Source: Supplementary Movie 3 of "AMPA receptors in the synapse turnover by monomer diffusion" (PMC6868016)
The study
The authors label AMPA-type glutamate receptor subunits (GluA1, GluA2) with fluorescent dyes and follow single spots on the surface of HEK293 cells and cultured mouse hippocampal neurons, to learn how the subunits assemble and how they move in the membrane.

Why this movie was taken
It belongs to the neuron experiments on receptor movement around synapses. The cell is a living mouse hippocampal neuron in primary culture (13 days in vitro in the related figure), with no drug treatment mentioned. Magenta is Halo7-tagged GluA1 labelled with the dye ATTO594; unlabelled endogenous subunits are not visible. Green is Homer1b-EGFP, marking synaptic regions (green arrowheads). The magenta arrowhead points to a GluA1 spot. Single panel, two-colour overlay, from a single-molecule TIRF microscope. Recording is at about video rate (33 ms per frame), replayed 15-fold slower than real time; no clock is printed. Many file frames are repeats. Scale bar 1 µm.

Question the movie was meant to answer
How does a GluA1 spot move over time, and where is it relative to the Homer1b-marked regions?

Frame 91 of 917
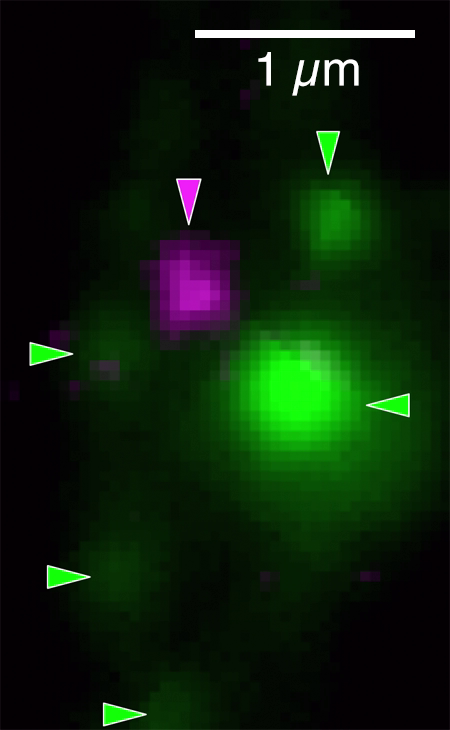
A hippocampal neuron receives excitatory input through AMPA receptors, tetramers of GluA subunits that open when glutamate binds. Earlier work shows that these receptors diffuse laterally in the plasma membrane and pause at the postsynaptic density, where auxiliary TARP subunits bind PSD-95. Homer1b is a deeper scaffold of that density, linked to Shank, so Homer1b-EGFP marks synaptic regions without itself being the main AMPA receptor anchor. Exchange between synaptic and extrasynaptic membrane helps set how many receptors a synapse can use. The experiment asks how one labelled GluA1 spot travels among these regions.

At this moment the GluA1 spot lies in membrane outside the marked synaptic regions, with its centre about 0.45 µm from the nearest, faint Homer1b cluster and about 0.7 µm from the brightest one. Homer1b is very unevenly distributed among the five clusters; the brightest probably holds more scaffold, though closeness to the TIRF-illuminated surface and expression level also affect brightness. The GluA1 spot's width is mostly optical blur, far larger than a receptor. It could be a single subunit or part of a larger assembly, since unlabelled endogenous partners are invisible. One frame cannot show whether it is diffusing or held in place.

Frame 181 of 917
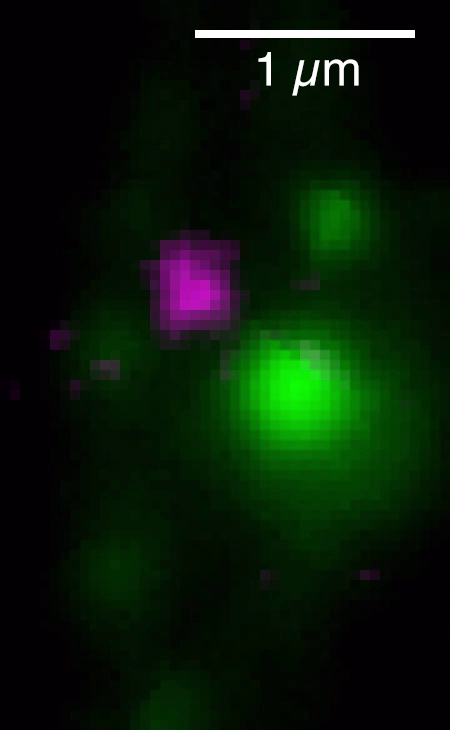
The neuron shows no new receptor behaviour over this interval. The GluA1 spot remains in the membrane between the Homer1b clusters, but this is not evidence that it is anchored there. Its pixel pattern, and even the isolated specks of camera noise around it, are the same as before, so this is almost certainly the same 33 ms exposure held on screen, with little or no real time passing in the cell. The slightly stronger GluA1 signal therefore shouldn't be read as added subunits.

The Homer1b-marked regions also keep their positions. Whether this receptor is diffusing or confined is still open. In other work, mobile extrasynaptic AMPA receptors often diffuse at around 0.1 µm² per second, which would give a typical step of about 0.1 µm per exposure, so only a few truly new exposures should be needed to start telling the two apart.

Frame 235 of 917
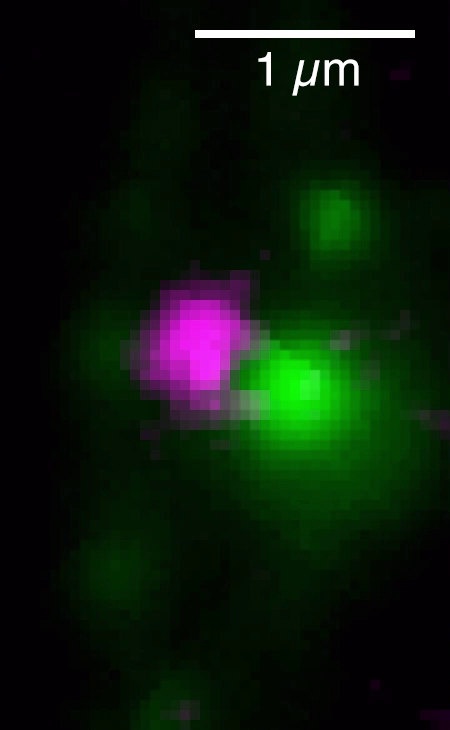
The GluA1-containing receptor is moving in the extrasynaptic membrane, so it is not rigidly held where it was first seen. Over three new exposures, roughly 0.1 s, its centre shifts about 0.1 µm, partly returns, then jumps about 0.23 µm toward the brightest Homer1b cluster, a net change of nearly 0.3 µm. The reversal and scale fit lateral diffusion at around 0.1 µm² per second or somewhat faster, better than directed transport, though so few steps cannot exclude confinement in a small membrane domain.

The receptor has neared this synaptic region without clearly entering it: their centres remain about 0.5 µm apart, and the overlap at their edges is probably optical blur. Movement during the first new exposure could have spread and dimmed the GluA1 signal, but by the last one the spot covers about twice its original area and gives at least 2.5 times its original light. Movement within the membrane cannot add light, so dye fluctuation, membrane coming closer to the coverslip, or a second labelled subunit nearby are the candidates; none of them shows capture or assembly. The faint extension toward the smaller cluster is too brief to show a visit.

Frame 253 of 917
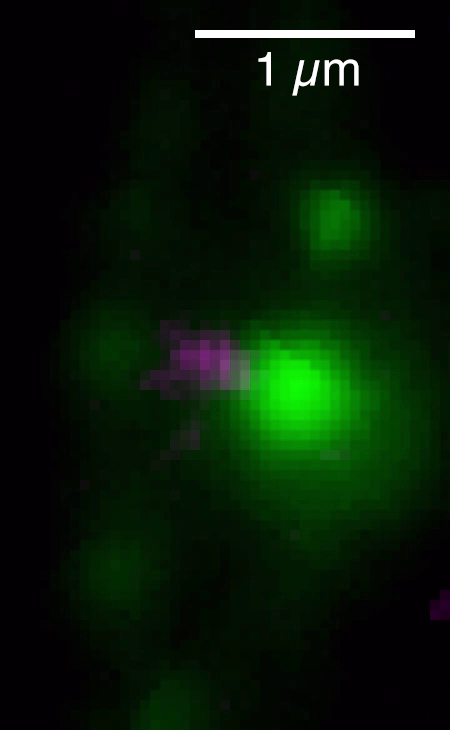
The GluA1-containing receptor is still in membrane beside the brightest Homer1b cluster, but its fluorescence drops to about a seventh in a single new exposure, about 33 ms. The remaining signal's centre lies only about 0.1 µm from the last position, toward that cluster and roughly 0.4 µm from its centre. That is an ordinary diffusive step, though less certain because so few photons define it, and it does not show synaptic entry.

In-plane movement alone would smear the signal, not shrink its area and total as seen here. The ATTO594 dye probably spent most of the exposure dark. Bleaching, or membrane lifting away from the coverslip and out of the TIRF field, is also possible. Endocytosis normally takes seconds or longer, so it is unlikely. If two labelled subunits had separated, a second spot might be expected, and none appears. The Homer1b signal cannot show whether focus or the membrane shifted, because the same Homer1b picture appears behind every GluA1 exposure. One dim exposure also cannot say whether the earlier brightening was dye fluctuation or a second labelled subunit.

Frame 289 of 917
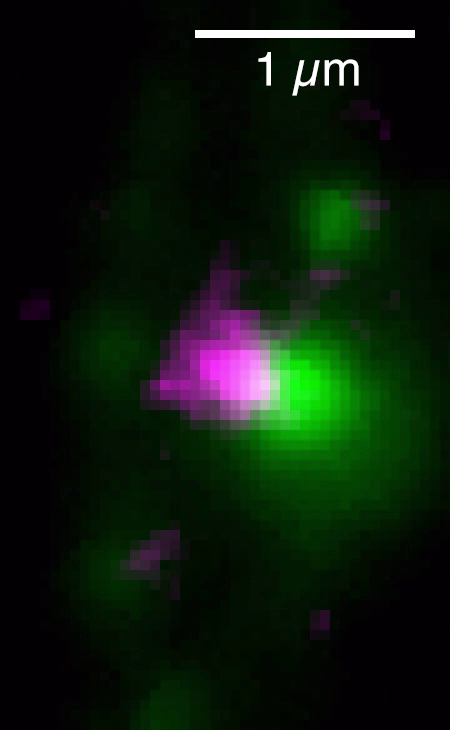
The GluA1-containing receptor reaches the edge of the brightest Homer1b-marked synaptic region, and its fluorescence returns. Over two new exposures (roughly 70 ms), its centre moves from about 0.4 to 0.3 µm from the Homer1b centre, in small steps of about 0.05 µm. This still fits ordinary diffusion: a random walk can easily make a few steps in one direction, so the approach doesn't show that the synapse is attracting it.

The quick recovery near the last position supports a brief dark period of the ATTO594 dye, or a brief lift of the membrane, and weakens bleaching or endocytosis as explanations. The signal returns to its level before the dimming, still about 2.5 times that of the first exposure, so the earlier rise was not a one-exposure flicker. A second labelled subunit cannot be ruled out; if there are two, both had to dim together, which a change in membrane height explains more easily than independent blinking. Movement within the exposure could also produce the spot's uneven tail away from the synapse.

The spot's inner edge overlaps Homer1b while its centre stays outside the cluster's bright core. The receptor is therefore probably perisynaptic; capture would require it to stay put over many exposures.

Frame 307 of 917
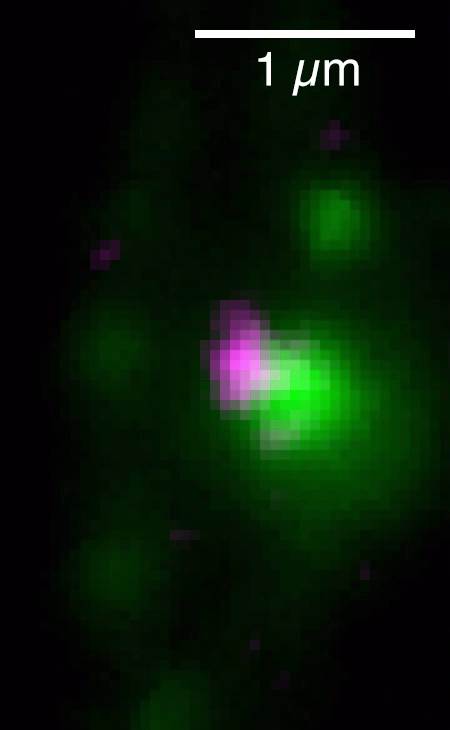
The GluA1-containing receptor lingers at the edge of the brightest Homer1b-marked region. In one new exposure (about 33 ms), its brightest part shifts by less than 0.1 µm and lies about 0.25 µm from the Homer1b centre. Free diffusion often produces steps this short, so one of them does not show that PSD-95 has captured the receptor.

The broad tail away from the synapse is gone, and the GluA1 signal is narrower and about half as strong. Its rapid loss fits movement within the previous exposure, though flickering or bleaching of a second labelled subunit could also explain it.

Weak GluA1 signal now reaches over the near side of the Homer1b cluster. The receptor may have briefly explored that membrane, but blur and noise could give the same patches. A typical postsynaptic density is only a few tenths of a micrometre wide, comparable to the blur, so the receptor is still best described as perisynaptic.

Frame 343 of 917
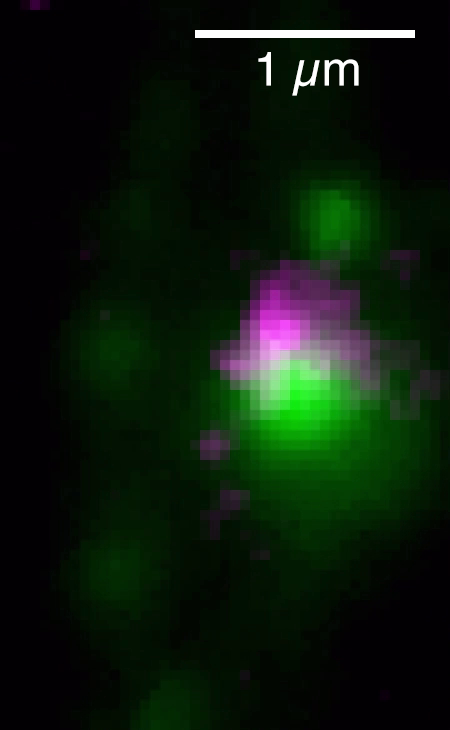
The GluA1-containing receptor moves around the rim of the brightest Homer1b-marked region rather than settling where it had lingered. Over two new exposures, about 70 ms, its brightest part first stays within about 0.05 µm of its last position, then shifts by roughly 0.15 µm along the edge, still a little over 0.2 µm from the Homer1b centre. This argues against tight anchoring at the earlier site, and a shift of this size needs only diffusion at around 0.1 µm² per second.

Before that shift, GluA1 signal already reached across the near side of the Homer1b cluster, and it now spreads wider, to about twice the area it had while lingering. The overlap's persistence makes noise alone less likely than I suggested earlier. The receptor probably sampled this membrane within each exposure, but a second labelled receptor or subunit could also broaden the signal, which has grown stronger as well as wider. Binding at the postsynaptic density is still not shown.

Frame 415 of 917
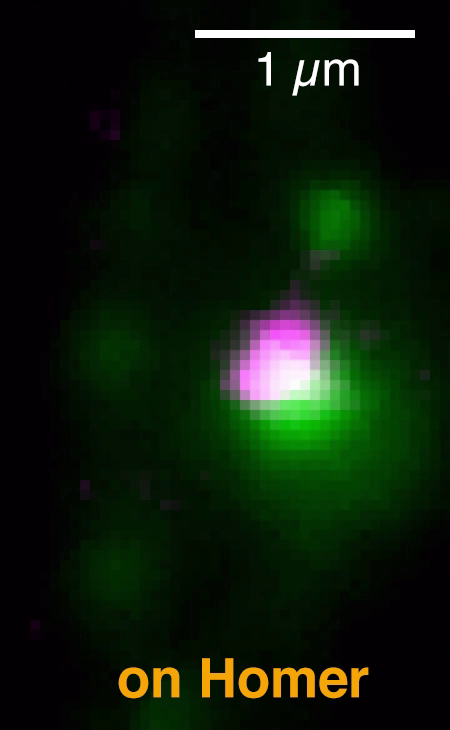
The GluA1-containing receptor now enters the brightest Homer1b-marked region, which the authors label "on Homer". Over four new exposures (roughly 0.13 s), it first backs off to about 0.3 µm from the Homer1b centre and hovers there, shifting by less than 0.1 µm at a time. It then moves inward by about 0.17 µm, leaving its centre only about 0.13 µm from that of the cluster, with strong overlap. A step this size needs only lateral diffusion, so the receptor probably wandered in from the perisynaptic membrane rather than being carried.

The broad signal seen across the near side of Homer1b earlier had largely faded by the next exposure, so it was at most a brief excursion. The authors gave no label then, although the spot's centre had already come within about 0.2 µm, so they probably don't score each exposure by distance alone. The GluA1 spot stretches along the rim just before entry, fitting motion during that exposure, then becomes compact. Slowing by TARP binding to PSD-95 could explain this, but one exposure cannot establish capture, and optical blur leaves open whether the receptor is inside the density or at its border.

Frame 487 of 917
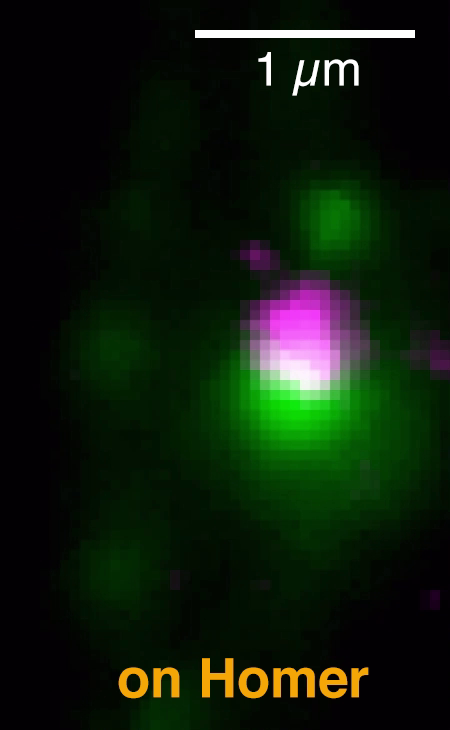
The GluA1-containing receptor stays with the brightest Homer1b-marked region but is not fixed within it. Over four new exposures (about 0.13 s), it first barely moves, its centre about 0.12 µm from the Homer1b centre. It then steps about 0.15 µm along and out to roughly 0.2 µm, edges back to about 0.13, and finally moves out again to just over 0.2 µm.

This back-and-forth weakens the idea that the compact spot at entry marked firm capture by PSD-95. Loose or brief TARP–PSD-95 binding, or crowding in the dense postsynaptic membrane, could still slow the receptor. However, the net shift of about 0.15 µm is also within the range of free diffusion at 0.1 µm² per second.

The receptor's centre never gets as far out as it was just before entry, so the authors' continuing "on Homer" label fits. It remains within the blurred outline of the Homer1b signal, which falls to half about 0.25 µm from its centre; that outline cannot separate the density from its perisynaptic border. The horn-like extensions midway are too faint to show a second receptor.

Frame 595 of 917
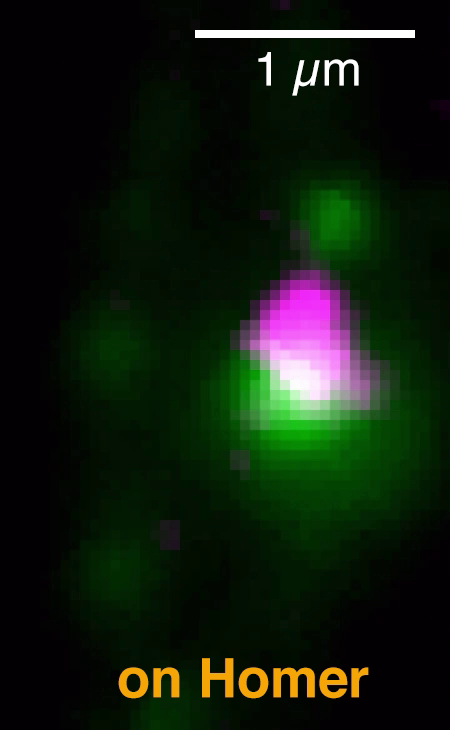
The GluA1-containing receptor remains at one side of the brightest Homer1b-marked region, moving in and out rather than escaping. Over six new exposures (about 0.2 s), its distance from the Homer1b centre goes from roughly 0.22 µm to 0.27, in to about 0.11, back to 0.25, in again to about 0.11 with strong overlap, then out to 0.22 and finally just under 0.2 µm.

Free diffusion at 0.1 µm² per second would typically carry it about 0.3 µm in this time, yet it ends within 0.05 µm of where it began. Together with its stay since entry, roughly 0.33 s, this makes temporary confinement more likely than my last note allowed, though one track cannot exclude a chance return. Several steps of about 0.15 µm argue against rigid anchoring, although the changing spot shape probably exaggerates some. Their alternation, each outward move soon followed by an inward one, is what a small enclosing domain would produce. Brief TARP–PSD-95 binding or crowding could give such loose trapping. The final elongation could be motion within the exposure or a second labelled subunit.

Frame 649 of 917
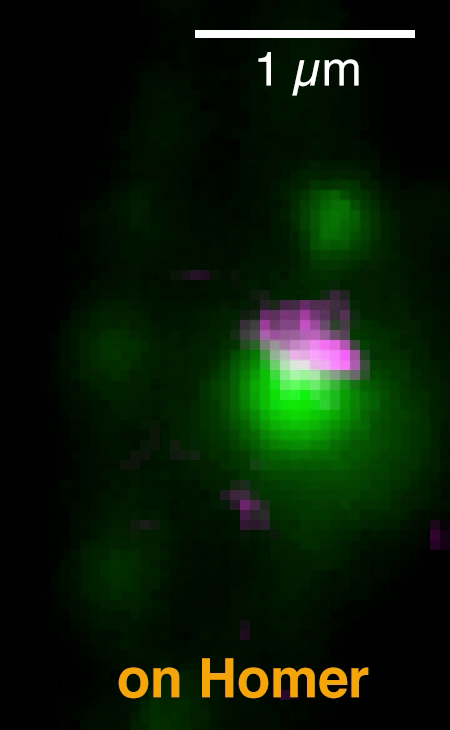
The GluA1-containing receptor remains loosely held at the same side of the brightest Homer1b-marked region, and its fluorescence then falls by about half. Over three new exposures (about 0.1 s), its centre moves from just under 0.2 to 0.15 µm from the Homer1b centre, stays there for one more exposure, then returns to about 0.2 µm.

Free diffusion at 0.1 µm² per second would typically carry it about 0.2 µm in this time and 0.4 µm in the roughly 0.43 s since entry. The smaller displacements, under 0.05 and about 0.15 µm, modestly strengthen the case for temporary confinement, perhaps by brief TARP–PSD-95 binding or crowding, but don't identify which.

The final signal is smaller and dimmer without a comparable jump, so the lost overlap with Homer1b need not mean that the receptor is leaving. As in the earlier dimming, ATTO594 may have been dark for part of the exposure. Bleaching of one of two labelled subunits is also possible; a quick recovery would favour blinking.

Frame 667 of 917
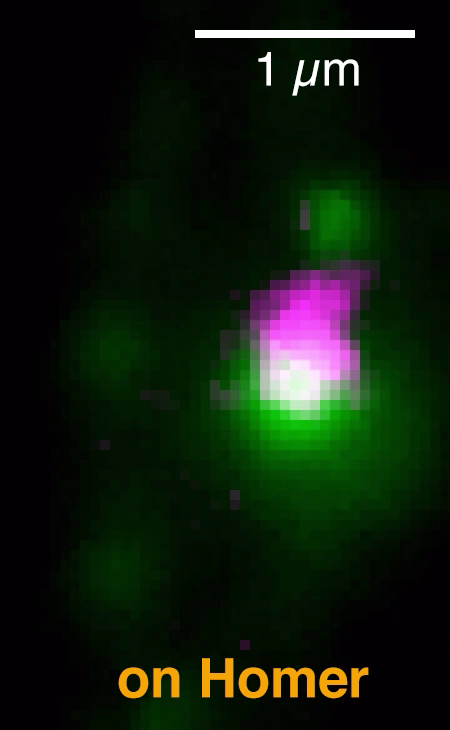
The GluA1-containing receptor is still at the brightest Homer1b-marked region, and its fluorescence returns in one new exposure (about 33 ms) to about the level it had before the dimming. Such quick recovery at nearly the same place favours ATTO594 blinking for the last dimming and weakens permanent bleaching, unless a second labelled subunit has just arrived.

The overall centre barely changes, about 0.2 µm from the Homer1b centre, but the signal now stretches about 0.75 µm, from near the Homer1b core outward toward the smaller cluster. One receptor could have moved across the border during the exposure, but a typical 0.1 µm step would hardly stretch the blur this far, and movement alone would dilute the light. Two labelled subunits lying apart, and so probably in separate receptors, are therefore a serious alternative, though one exposure cannot settle it.

The strong overlap shows renewed contact with the synaptic region within optical blur, not binding to PSD-95. Loose confinement remains plausible.

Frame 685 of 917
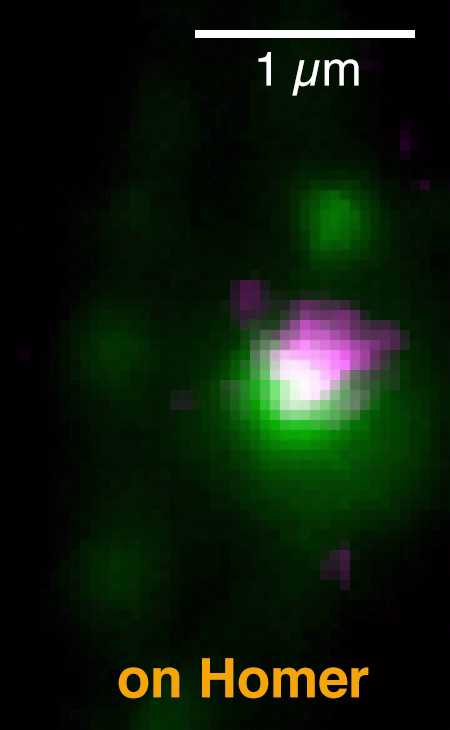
The GluA1-containing receptor shifts deeper into the brightest Homer1b-marked region. In one new exposure (about 33 ms), its overall centre moves inward by roughly 0.1 µm, to about 0.15 µm from the Homer1b centre, where the overlap is strong. That is an ordinary diffusive step, and the receptor is now about as deep as when it entered some 0.5 s ago. Its continued return to this side of the cluster adds a little support for loose confinement, without showing PSD-95 binding.

The long outward stretch has shortened and dimmed, leaving a weaker shoulder along the rim. No clear second spot separates, so two labelled receptors lying apart now seem somewhat less likely than I suggested, though one could have gone dark or moved closer. The faint patch roughly 0.4 µm away is too dim and brief to count as a departing subunit; it is probably noise.

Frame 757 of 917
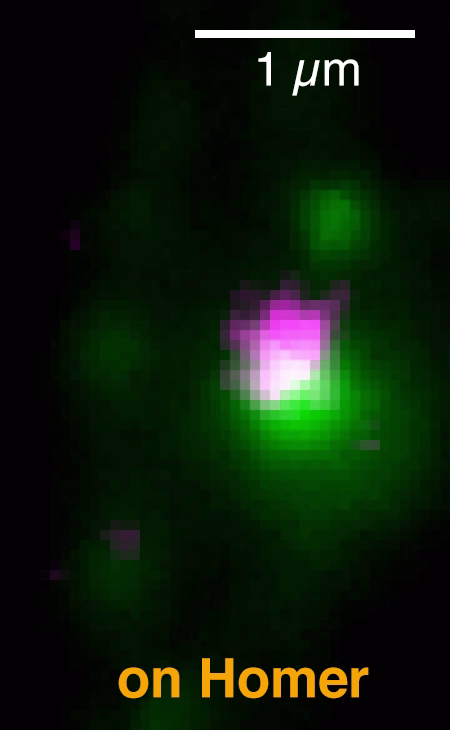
The GluA1-containing receptor keeps to the same side of the brightest Homer1b-marked region without escaping. Over four new exposures (about 0.13 s), its overall centre stays 0.12–0.18 µm from the Homer1b centre while the spot first shows an uneven outward lobe, then becomes compact. It next stretches at least 0.6 µm toward the smaller cluster and shortens again, ending about 0.17 µm out. An offset of 0.1 µm or so from the middle is too small to separate from imperfect alignment of the two colours, so it does not show that the receptor is kept out of the core.

Some 0.63 s after entry, free diffusion at 0.1 µm² per second would typically have carried it about 0.5 µm; it lies less than 0.1 µm from where it entered. This strengthens the case for loose confinement, through crowding or brief TARP–PSD-95 binding, which this movie cannot distinguish.

The compact exposure fits less movement while the camera was recording, but is too short to show capture. The recurring outward stretch makes a second labelled receptor nearby somewhat more likely than my last note allowed; still, no separate spot resolves. The smaller cluster isn't clearly visited.

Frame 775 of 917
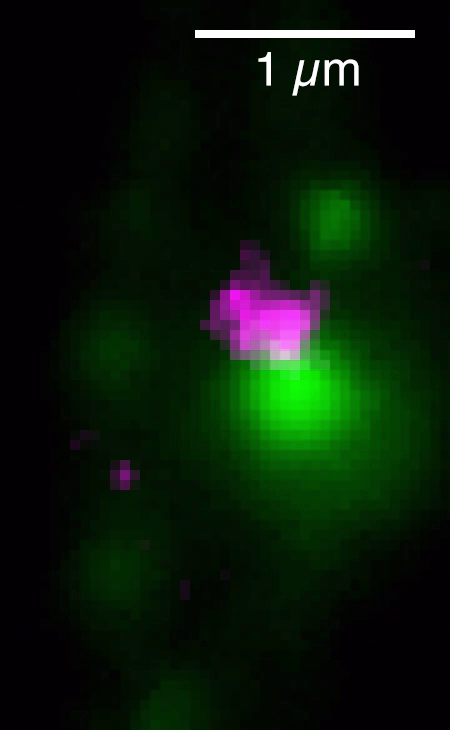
The GluA1-containing receptor steps out of the brightest Homer1b-marked region, and the authors drop their "on Homer" label. In one new exposure (about 33 ms), its overall centre moves outward by roughly 0.15 µm, to about 0.33 µm from the Homer1b centre, leaving only a thin strip of overlap. A step this size needs only lateral diffusion, so whatever kept the receptor here for about 0.7 s was weak and reversible, as expected of crowding or brief TARP–PSD-95 binding rather than stable capture.

This is the farthest out it has been since entry; during the labelled stay its centre never passed about 0.27 µm. A return could still follow at once. The GluA1 signal has weakened by about a third and is uneven, with a second bright patch about 0.25 µm to one side. That is within the optical blur, so movement during the exposure, noise or a second labelled subunit could each explain it. The receptor has not reached the smaller cluster, about 0.55 µm away.

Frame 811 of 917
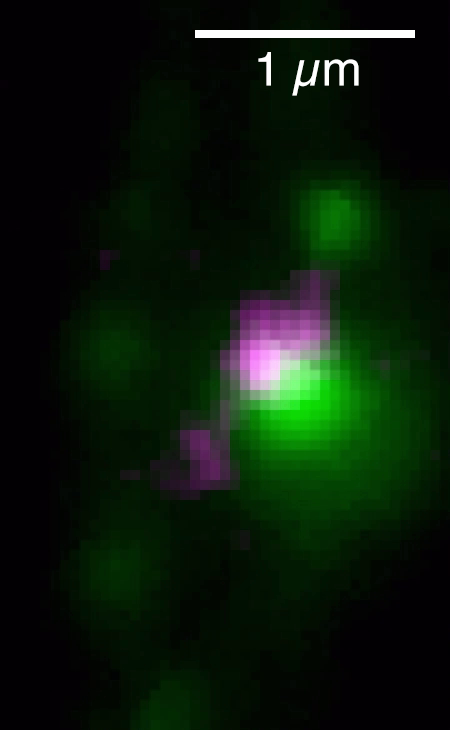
The GluA1-containing receptor slips back into the brightest Homer1b-marked region almost at once, so its exit was only a brief excursion across a permeable border. In the very next exposure (33 ms) its centre moves from about 0.33 to 0.2 µm from the Homer1b centre, restoring the overlap, and in the one after it drifts about 0.05 µm along the rim, slightly further in. Both steps need only lateral diffusion, and the quick return fits loose confinement by crowding or brief TARP–PSD-95 binding, though chance return remains possible.

The authors' "on Homer" label stays off although the receptor is as close as during much of the labelled stay. They may therefore be scoring a sustained residence rather than each exposure's distance.

A faint GluA1 patch appears about 0.5 µm away along the cluster's flank, joined to the spot by a thin bridge. It is larger than the isolated noise specks and too far for one receptor's typical step, so a second, dim labelled receptor is possible; a single exposure cannot exclude noise or show a split.

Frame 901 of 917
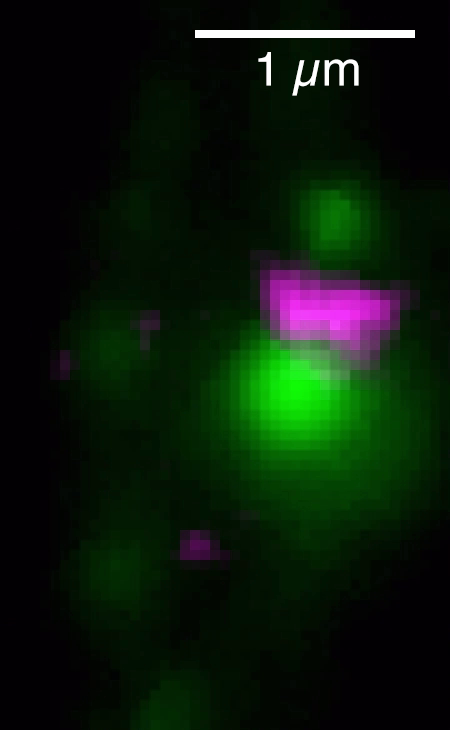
The GluA1-containing receptor leaves the brightest Homer1b-marked region again, ending in membrane midway between it and the smaller cluster, about 0.4 µm from each centre. Over five new exposures (roughly 0.17 s), its distance from the brighter centre goes from about 0.17 to 0.24 µm, returns to about 0.17, then grows to 0.28 and 0.37 µm in two outward steps of about 0.1 µm. The inward visit before the exit fits lateral diffusion with loose, reversible retention better than stable PSD-95 capture. After the last exit it returned in the next exposure, so this need not be final, and it has not clearly entered the smaller region.

The signal ends about 0.65 µm long and bright throughout. Movement alone should dilute it, so a second labelled subunit nearby remains possible, as does ATTO594 fluctuation.

The faint flank patch vanished by the next exposure shown, and a similar one now appears elsewhere, so I would now treat it as background rather than evidence for a second receptor.

